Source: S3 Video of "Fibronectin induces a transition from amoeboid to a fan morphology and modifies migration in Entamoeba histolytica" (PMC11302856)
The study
The authors use live imaging, a flow chamber, cytoskeleton inhibitors and image analysis to ask whether fibronectin, a component of host tissue, affects the adhesion, shape and migration of trophozoites of the parasitic amoeba Entamoeba histolytica (strain HM-1:IMSS).

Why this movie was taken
It illustrates the measurement of migration angle, the angle between a cell's main axis and its displacement between successive time points. Two panels each show one trophozoite moving freely: left, on non-coated glass (labelled Glass); right, on fibronectin-coated glass (labelled Fibronectin). No inhibitor is mentioned. By the methods, cells are loaded with CellTracker Red, a cytoplasmic dye, shown here in grey, and imaged by spinning-disk confocal. The yellow outline appears to be the cell contour from Active Contours segmentation in Icy. The methods give one frame per 300 ms for live imaging, but this is not confirmed for this file; playback is 15 frames/s. Many frames in the file are repeats. No clock or scale bar is visible in the frames seen.

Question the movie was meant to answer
How does each cell's direction of movement relate to its own main axis on each substrate, and how does its shape behave as it moves?

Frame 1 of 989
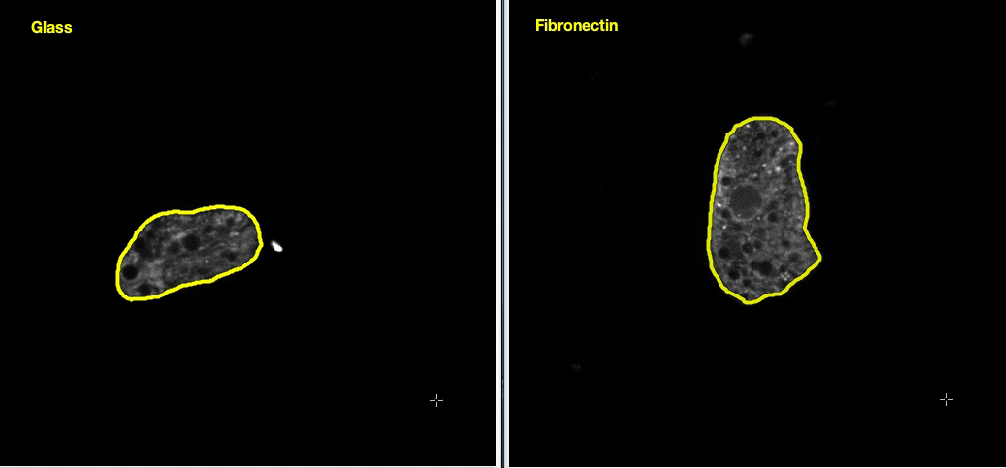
Each panel holds one *Entamoeba histolytica* trophozoite, the invasive stage that crawls through host tissue. In other work, these amoebae move mainly by pressure: actomyosin contracts the cortex, the membrane detaches or the cortex yields locally, and cytoplasm pours into a bleb-like pseudopod while the rear retracts. Adhesion can change this, because fibronectin binds amoebic surface receptors and triggers actin-rich adhesive structures. The experiment asks whether fibronectin changes how well displacement follows the cell's long axis; a small angle would mean the cell travels the way it is stretched.

Both cells are already elongated, so each has an axis, but one frame cannot show which end leads. CellTracker Red fills the cytoplasm and is excluded from the many round vacuoles, probably endocytic compartments in these heavily feeding cells. The glass cell is a smooth, blunt-ended capsule whose cytoplasm is streaked lengthwise, which suggests streaming along its axis, though motion during the exposure could produce or exaggerate this. The fibronectin cell looks broader, with sharply resolved vacuoles and a large, round, evenly grey body that is probably the nucleus, hinting at slower internal flow. A pointed corner on one flank may be a small protrusion or an attached edge under tension.

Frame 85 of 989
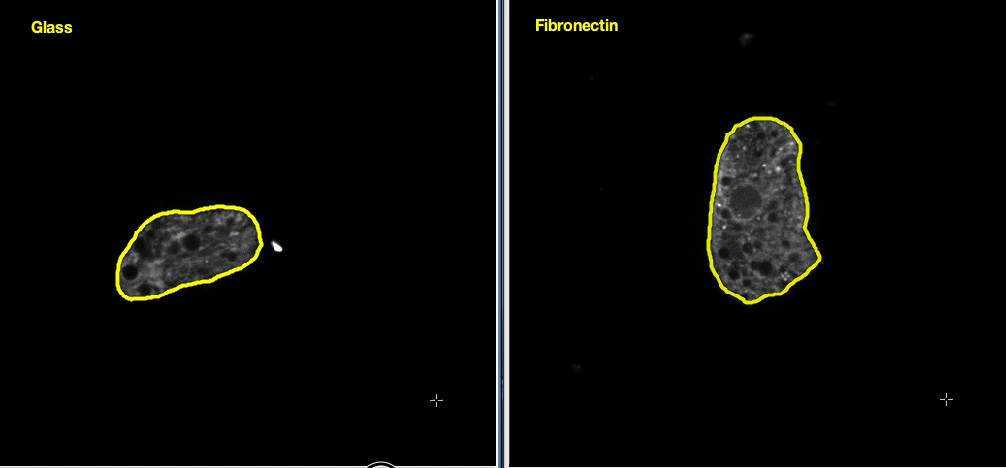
Neither trophozoite has moved or changed shape, and this stillness almost certainly belongs to the recording rather than to the amoebae. Every vacuole, bright granule and contour bend keeps its place in both cells, including the lengthwise streaks in the glass cell and the pointed flank corner of the fibronectin cell. A living trophozoite, even one stuck firmly to its substrate, would be expected to shuffle its vacuoles and granules as the cytoplasm flows and the actomyosin cortex contracts. Both cells freezing completely together therefore points to one time point being repeated, as elsewhere in this file.

The interval thus gives no displacement and no migration angle, and it cannot be read as fibronectin holding a cell in place. It also leaves open which end leads in either cell, and whether the streaks on glass reflect real cytoplasmic streaming.

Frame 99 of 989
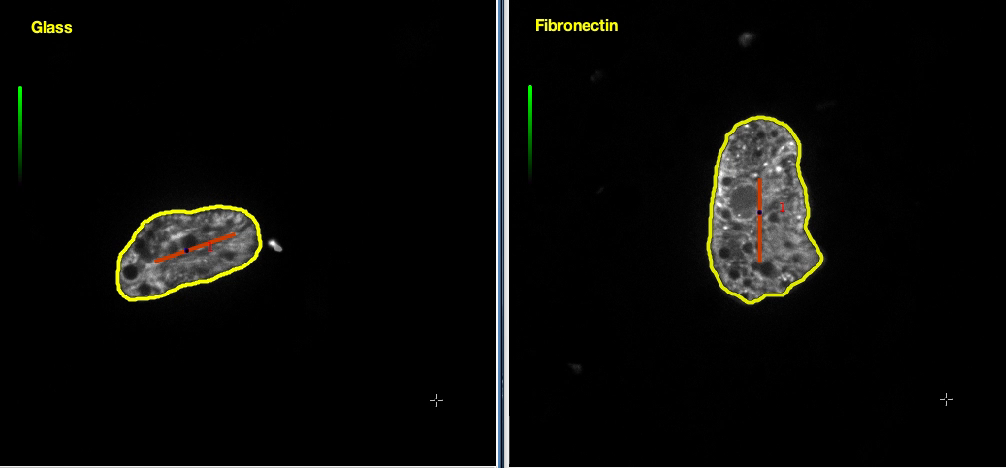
Both trophozoites are still at essentially the same instant, so neither has migrated: the nucleus-like body, vacuoles and granule clusters keep their places, and the contours differ only trivially. Dye, debris and background all brighten together, which means a display change rather than fresh dye uptake or a rise in cytoplasmic content.

What is new is the polarity measurement. The line added to each cell is probably its main axis, with a dot near the cell centre. It follows the elongation of each cell, which is roughly twice as long as wide on glass and slightly less on fibronectin. That axis has no front or rear; only displacement can show whether the pseudopod forms along it or from a flank.

The brighter view also reveals faint streaks in the fibronectin cell, some apparently running toward the flank corner. This weakens my earlier hint of slower flow there: cytoplasm may be moving toward the corner, but a still image cannot distinguish that from static texture.

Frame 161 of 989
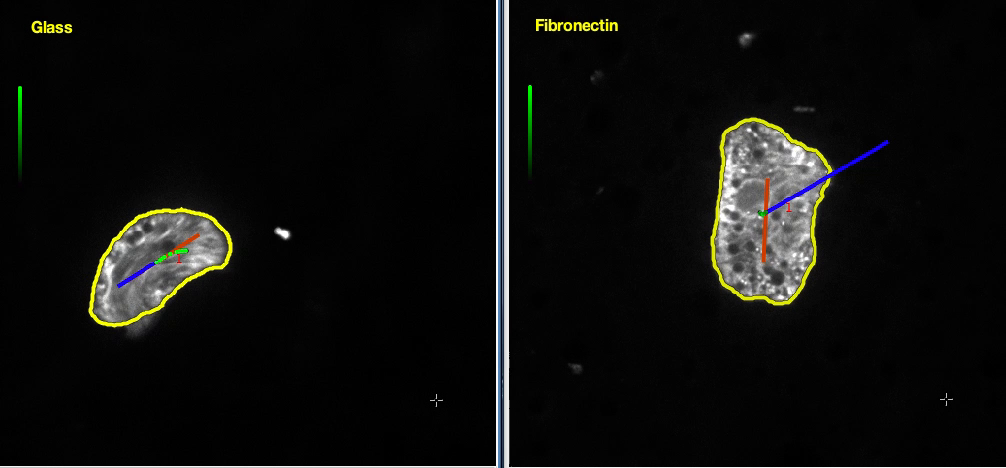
The glass trophozoite is now crawling: the end that held the large vacuole leads, and the opposite end retracts by a similar distance. Its displacement first runs close to the main axis. The front then swings to one side and the axis follows, bending the cell into a bean. Lengthwise streaks curve with the body and vacuoles collect along the convex flank, supporting real cytoplasmic streaming into the front, probably driven by cortical contraction. Faint cytoplasm beyond the contour at the leading end may be a new bleb missed by segmentation.

The fibronectin trophozoite remodels without travelling. Its old flank corner flattens while a new bulge grows farther along the same flank, with streaks running into it; the nucleus-like body barely moves. Displacement therefore points obliquely out of the flank and switches with the active site, giving large angles. These partly reflect shape change shifting the centroid. Competing lateral protrusions on a still-anchored body would explain this, but adhesion itself is not visible.

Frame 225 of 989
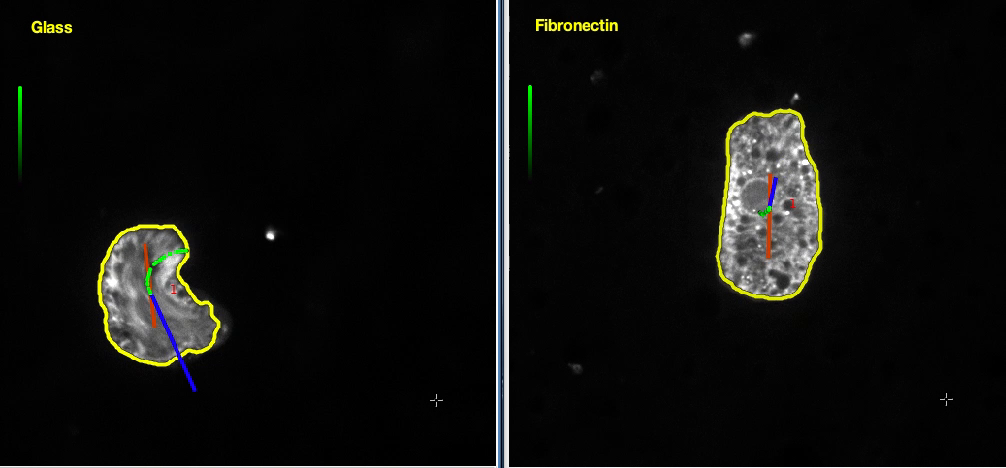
The glass trophozoite is steering by repeatedly placing new protrusions on the inner side of its front. Its displacement turns almost a right angle while the body bends into a C. Faint cytoplasm appears just outside the contour before the cell fills that place, supporting my earlier bleb reading. At one stage the old tip and a new lobe coexist, then merge, and another lobe grows farther round the turn. Streaks curve into it while the rear retracts, consistent with contraction-driven flow. The axis lags the turning front, so the migration angle, at first near zero, widens to roughly 15–20 degrees. The bending costs the cell much of its elongation: it drops from about 1.8 to 1.4 times as long as wide, so part of the lag reflects an axis that is less well defined.

The fibronectin trophozoite absorbs its flank bulge and extends slightly at the nearby end, becoming longer and narrower. Its nucleus-like body hardly shifts, so this is still mostly remodelling. Displacement swings between axial and oblique before ending near the axis, and such small centroid shifts make its angle a weak indicator of true travel. Firm attachment could explain this, but so could weak polarity.

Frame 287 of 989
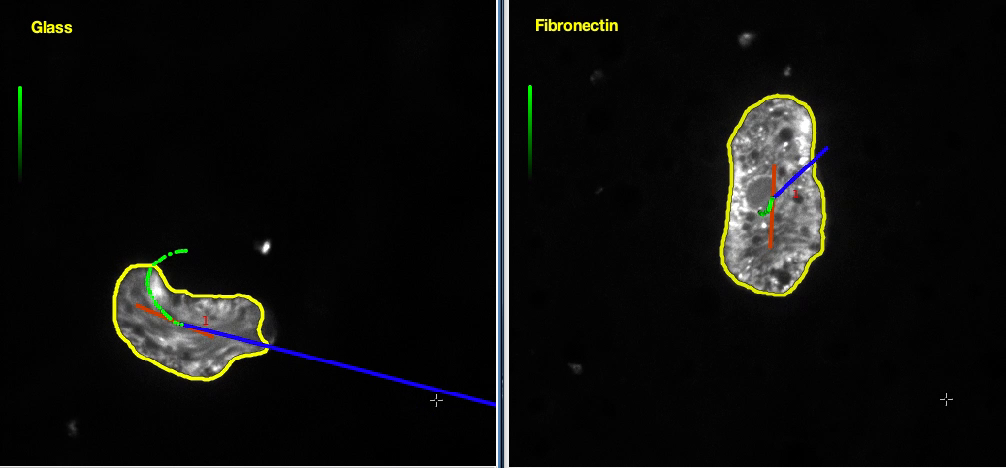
The glass trophozoite continues its turn by swinging its long axis round behind its front. The axis catches up almost at once and stays within about 15 degrees of displacement, so the earlier lag was transient, and the cell regains elongation, from about 1.4 to 1.7 times as long as wide. Dim protrusions appear on one corner of the front, then on its other, inner side, and the course bends further that way. Renewed cortical detachment at shifting sites probably steers it, with contraction pushing cytoplasm forward along the curved streaks. The bright patch at the inner bend hardly moves as the body slides past and is now near the rear. It could be a fold or an attachment point.

The fibronectin trophozoite extends its nearby end as a tip that broadens into a lobe, while the far end barely retracts and the nucleus-like body hardly shifts. Displacement is near-axial until the flank bulges again below a new waist, widening the angle to about 45 degrees. Most of its vacuoles and granules stay nearly in place between time points, moving less than about 0.1 µm against roughly 0.5 µm in the glass cell. Its streaks therefore mark at most slow or local flow toward the lobe and flank. Weaker drive to the whole cell body or firmer anchorage could both produce this.

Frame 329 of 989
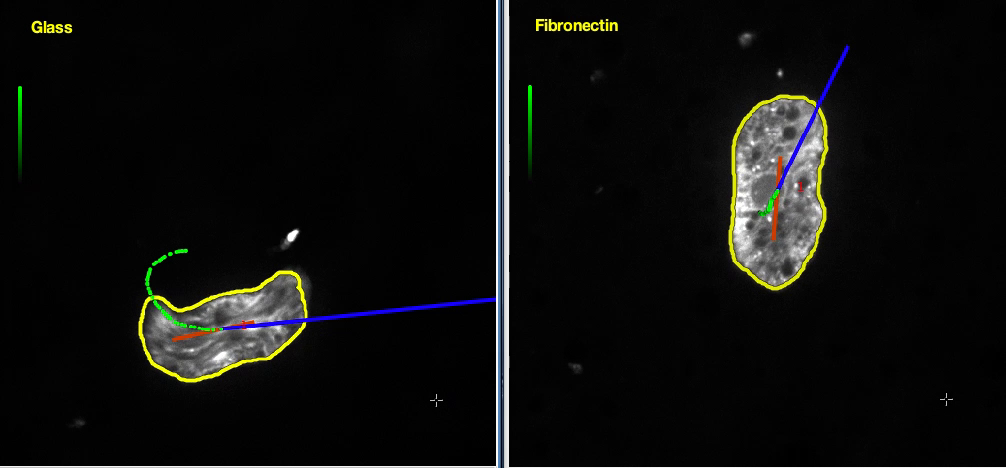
The glass trophozoite keeps turning the same way, now with its body leading the course. The notch between its two front corners fills, then dim cytoplasm rims the tip and shifts to the inner corner, where a new lobe appears. This repeat favours successive bleb-like protrusions filled by pressure-driven flow. Because front and rear both reorient, the axis rotates past the displacement direction; the angle peaks near 15 degrees, then falls below 10. The C-bend opens and the streaks straighten, and the cell reaches its most stretched form so far, about twice as long as wide. The bright inner patch moves with the retracting rear and fades, so a transient fold now seems likelier than a fixed attachment.

The fibronectin trophozoite develops a broader front and a narrower rear. The first flank bulge carries its angle to about 70 degrees and then subsides, and the angle drops almost to zero. Its flank next swells near the leading end, filling the old waist, while the opposite end tapers and the far flank draws in slightly. The angle settles at roughly 20–30 degrees, suggesting growing polarity. The nucleus-like body creeps only about 1 µm, so this remains mostly remodelling, with or without strong adhesion.

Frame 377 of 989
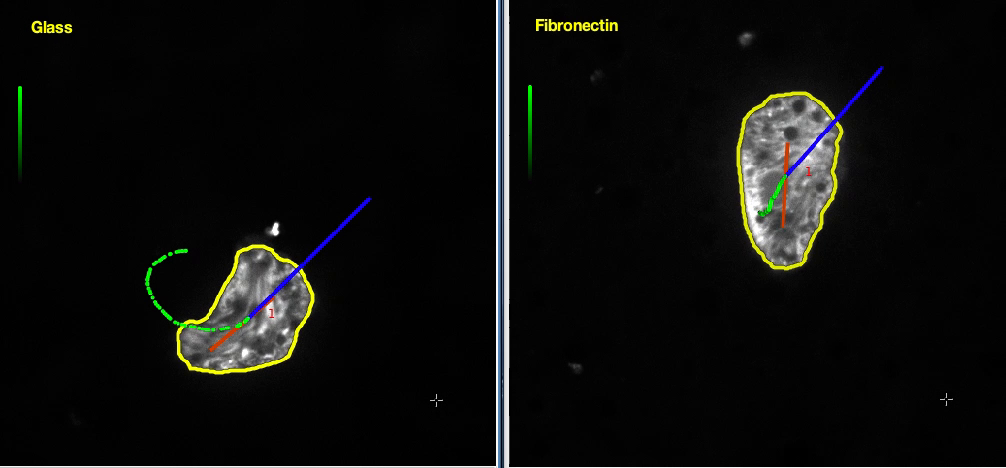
The glass trophozoite turns further by replacing its front. Its old tip stalls while a lobe emerges from the inner flank just behind, preceded by dim cytoplasm outside the contour. Lobe and tip coexist across a notch, then merge into one broad front. Streaks now bend into the lobe as the rear retracts, consistent with contraction redirecting cytoplasm through a newly yielding patch of cortex. Displacement swings past the axis, and the angle approaches 15 degrees before the axis catches up, to about 5. As in its C-shaped turn, the cell becomes clearly shorter and broader, from about twice to one and a half times as long as wide, so its long axis is less well defined whenever it builds a new front.

The fibronectin trophozoite now truly retracts its tapering rear, while its front advances only slightly and a small bulge comes and goes on the flank. It therefore shortens into a wedge. Its displacement nonetheless tilts toward the broad front corner, and the angle rebounds from about 15 to nearly 40 degrees, so the earlier fall did not mark lasting alignment. Front and rear can differentiate without movement following the axis.

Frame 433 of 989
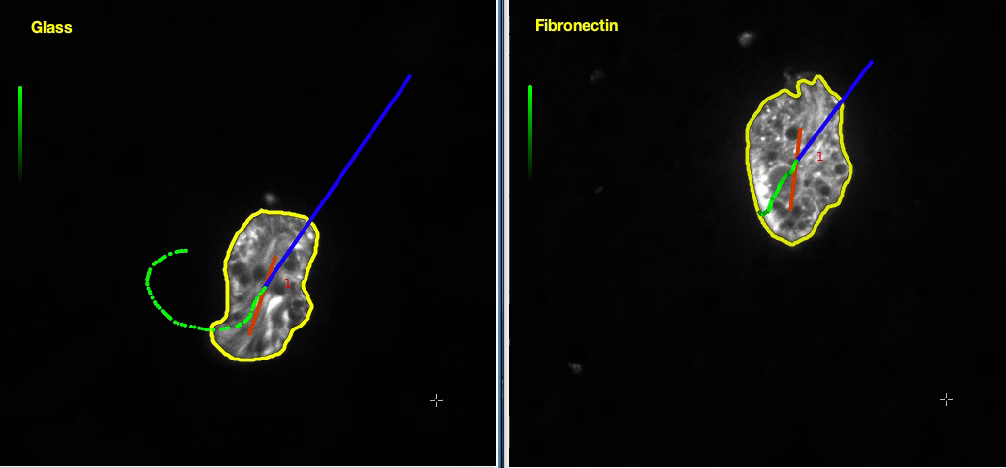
The glass trophozoite ends its one-way turn by moving protrusion to the other side of its front. Dim cytoplasm first appears on the inner corner, then as a rounded cap on the outer one. The cap fills, leaves a notch and merges into a broad front as streaks straighten into it. This sequence fits a bleb forming where cortex detaches, then being loaded by pressure-driven flow. The angle jumps to about 23 degrees, falls near zero as the axis catches up, then reopens to 15–20 degrees as the course bends outward. The cell lengthens again. The thin spike is a bright particle caught by the outline; the advancing front apparently pushes it without visibly engulfing it.

The fibronectin trophozoite now advances modestly, with its rear retracting and its front extending. A flank bulge first widens its angle to about 65 degrees; it drops below 10, then returns to roughly 30 as streaks feed a front-corner lobe. Dim cytoplasm beside that lobe suggests blebbing also persists on fibronectin.

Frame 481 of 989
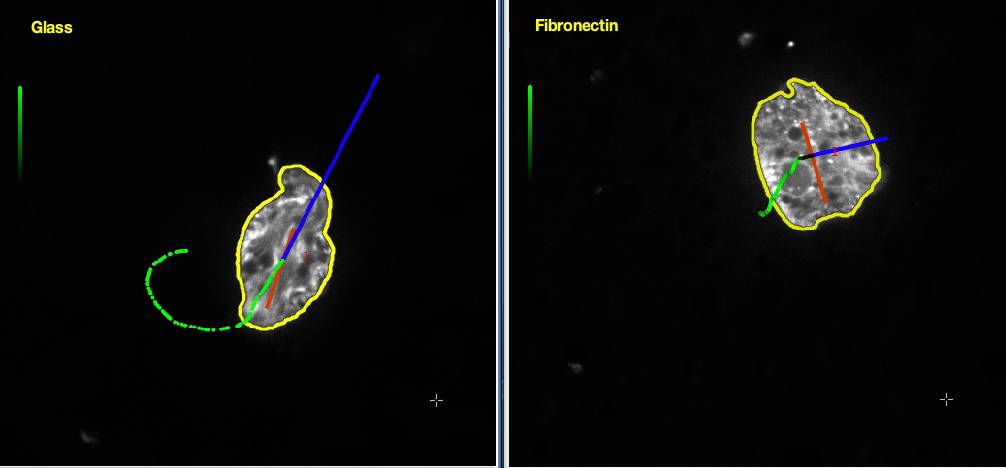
The glass trophozoite now keeps a steadier course, with displacement 15–20 degrees off its axis before falling below 10. An outer-corner lobe pairs with the old tip across a notch, and the two merge. Dim cytoplasm then caps the front, and a smooth lobe lacking vacuoles appears there. A bright arc crosses its base, near the former front edge. This is the clearest bleb so far: membrane probably lifted off and clear cytoplasm rushed in, while the old cortex held granules back. The rear retracts and the bend straightens. The bright particle stays just ahead, not engulfed.

The fibronectin trophozoite abandons its front-corner lobe for its flank. One lobe emerges toward the rear, with dim cytoplasm just outside it, then the neighbouring flank swells until they merge, with streaks fanning into it. The opposite flank barely retracts, so the cell rounds up, from about 1.6 to 1.2 times as long as wide. Displacement swings nearly perpendicular to an increasingly ill-defined axis and stays there, so polarity has been lost or is being reoriented. The nucleus-like body follows by about 3–4 µm, its largest step so far, so the swing includes real movement of the cell interior as well as outline change.

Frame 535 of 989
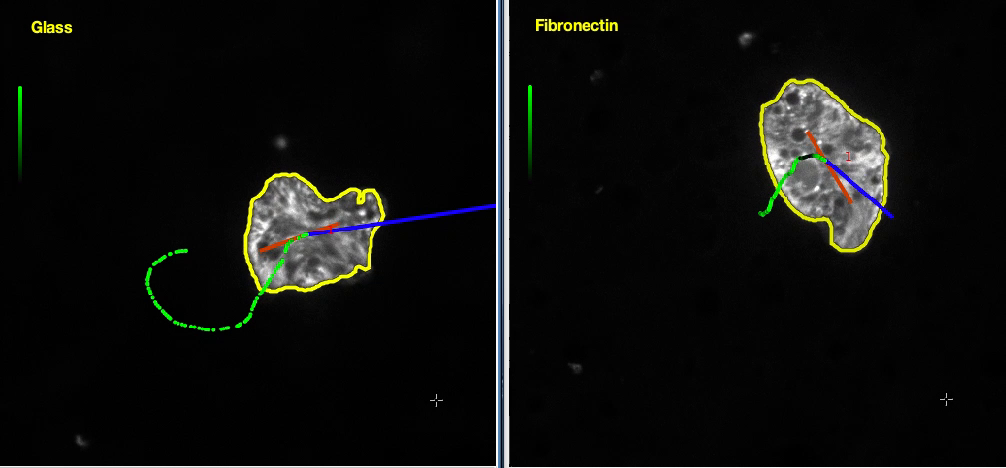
The glass trophozoite abandons its front and builds a new one from its flank, swerving opposite to its long first turn. Granular cytoplasm first fills the clear bleb and the bright arc disappears, as expected if the old cortex broke down. The front then stalls as dim cytoplasm appears beyond the outer flank, followed by a vacuole-poor lobe that broadens as streaks fan into it, probably another bleb drawing pressure-driven flow. The contour at first leaves this lobe out, so displacement looks short and then jumps when the lobe is included; the angle's climb from near zero to 45 degrees follows the swerve, but its timing is approximate. The angle then drops to about 10. This alignment comes mostly from the lobe redefining the axis: the body becomes roughly triangular, only about 1.2 times as long as wide, with the old front persisting as a blunt corner, rather than swinging round.

The fibronectin trophozoite reorients toward the side of its former rear, settling my earlier question about lost polarity. Its flank lobe, crossed by curved bright streaks and edged by dim cytoplasm, merges with the flank beside that end, then extends a smooth, vacuole-poor lobe. The cell lengthens and the angle falls unevenly from about 85 to 20 degrees. The nucleus-like body hardly shifts, so the lobe moves while most of the cell body stays.

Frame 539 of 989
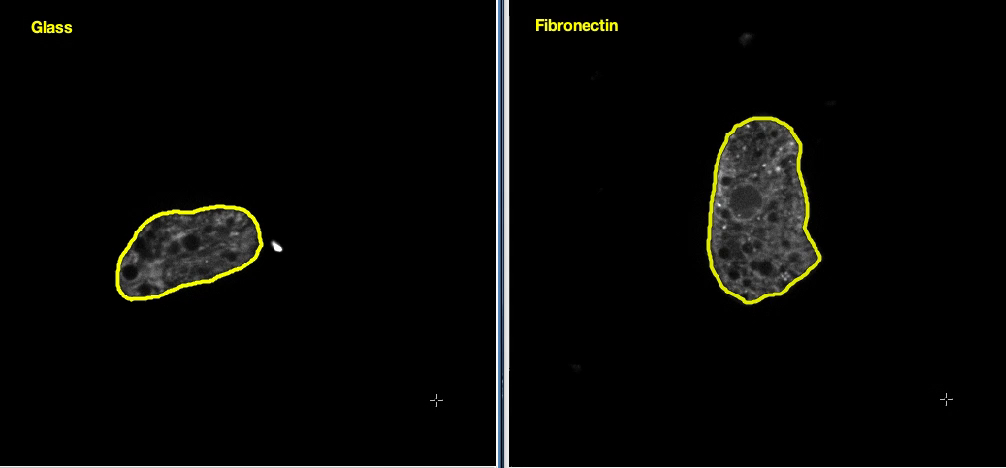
Neither trophozoite moved this way: the recording has returned to its starting moment. The glass cell is again a smooth, lengthwise-streaked capsule and the fibronectin cell again has its pointed flank corner, each centred where its completed track began. No amoeba could rebuild its old outline, vacuole pattern and position in four frames, so this is not recoil or retraction, and the dimmer cytoplasm is the original display setting rather than dye loss.

The reset does allow a before-and-after comparison. The glass trophozoite crawled about two cell lengths along a U-shaped path with a final swerve, the fibronectin one about half a length. The nucleus-like body on fibronectin ended about a third of a cell length from its start, reached by small steps that were each hard to see, so this cell did advance slowly beneath its changing outline. Stronger anchorage on fibronectin could produce this slow, protrusive remodelling, but one cell per substrate cannot separate it from ordinary variation.

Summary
*Entamoeba* trophozoites probably move by contracting their cortex, which drives cytoplasm into bleb-like protrusions while the rear retracts; in other work on this species, intracellular pressure builds before cytoplasm streams into a bleb, and contractile forces then pull in the rear (PMC5569094). The dye shows cytoplasm only, so contraction, blebbing and adhesion are inferred. Both cells are held at one instant until about frame 99 (7 s of playback; real time is unconfirmed).

The glass trophozoite then crawls about two cell lengths (roughly 60 µm, using scale bars from companion movies of what appear to be the same cells) along a U. It curves one way until about frame 377 (25 s), adding lobes on the inner side of its front. It switches sides by frame 433 (29 s), extends its clearest bleb by 481 (32 s), and swerves on a flank lobe by 535 (36 s).

The fibronectin trophozoite mostly remodels. Flank bulges come and go until frame 329 (22 s), its rear retracts by 377, and it advances modestly by 433. It then rounds up through a flank lobe (481) and reorients toward the side of its former rear (535). Its track covers about half a cell length (roughly 20 µm), and its nucleus-like body shifts by about a third. At 539 the recording restarts.

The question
The movie answers partly. The glass trophozoite mostly moves along its axis: the angle is typically about 9 degrees and nearly always within 25. It opens when a new lobe turns the front and closes as the body follows (frames 225–433), reaching about 45 degrees during the last swerve (before 535). The cell stretches to twice its width on straighter stretches (329) but shortens and broadens each time it builds a new front, at 225, 377 and most at 535, where it becomes triangular.

The fibronectin trophozoite's angle is typically about 30 degrees and ranges from near zero to 90 (161, 303, 409, 449–481, 535) as its shape changes from elongated to wedge to rounded and back. Its small displacements let shape change shift the centroid. However, the angles stay about as large when displacement is taken over ten time points, so jitter between neighbouring time points is not the explanation. One cell per substrate cannot establish a fibronectin effect.

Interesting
1. On glass, dim cytoplasm appears outside the contour before lobes fill (329, 433), and a bright arc later crosses a clear lobe's base (481). This could mark membrane detachment, with old cortex persisting briefly. Fairly confident of the sequence, moderately of blebbing. Test: image membrane and F-actin markers together, with and without myosin inhibition.

2. The glass cell repeatedly places lobes on the same side of its front (161–377). The curved cortex or streaming may bias the next site, giving short-term directional memory. Low confidence, from one cell. Test: compare successive lobe positions and turn directions in many cells against a random model.

3. The fibronectin cell keeps making lobes, yet most of its interior moves slowly, typically 0.2 µm or less per time point against about 0.25–0.5 µm on glass. In the companion flow map its fastest flow in the late stage is confined to the growing lobe (about 481–535). Flow therefore seems local here, whereas on glass it runs through much of the cell. Anchorage could hold the cell body while lobes grow, or polarity may simply be weak. Confident of the slow interior and limited travel, unsure of the cause. Test: measure flow and traction forces together, at graded fibronectin densities and with receptor blocking.

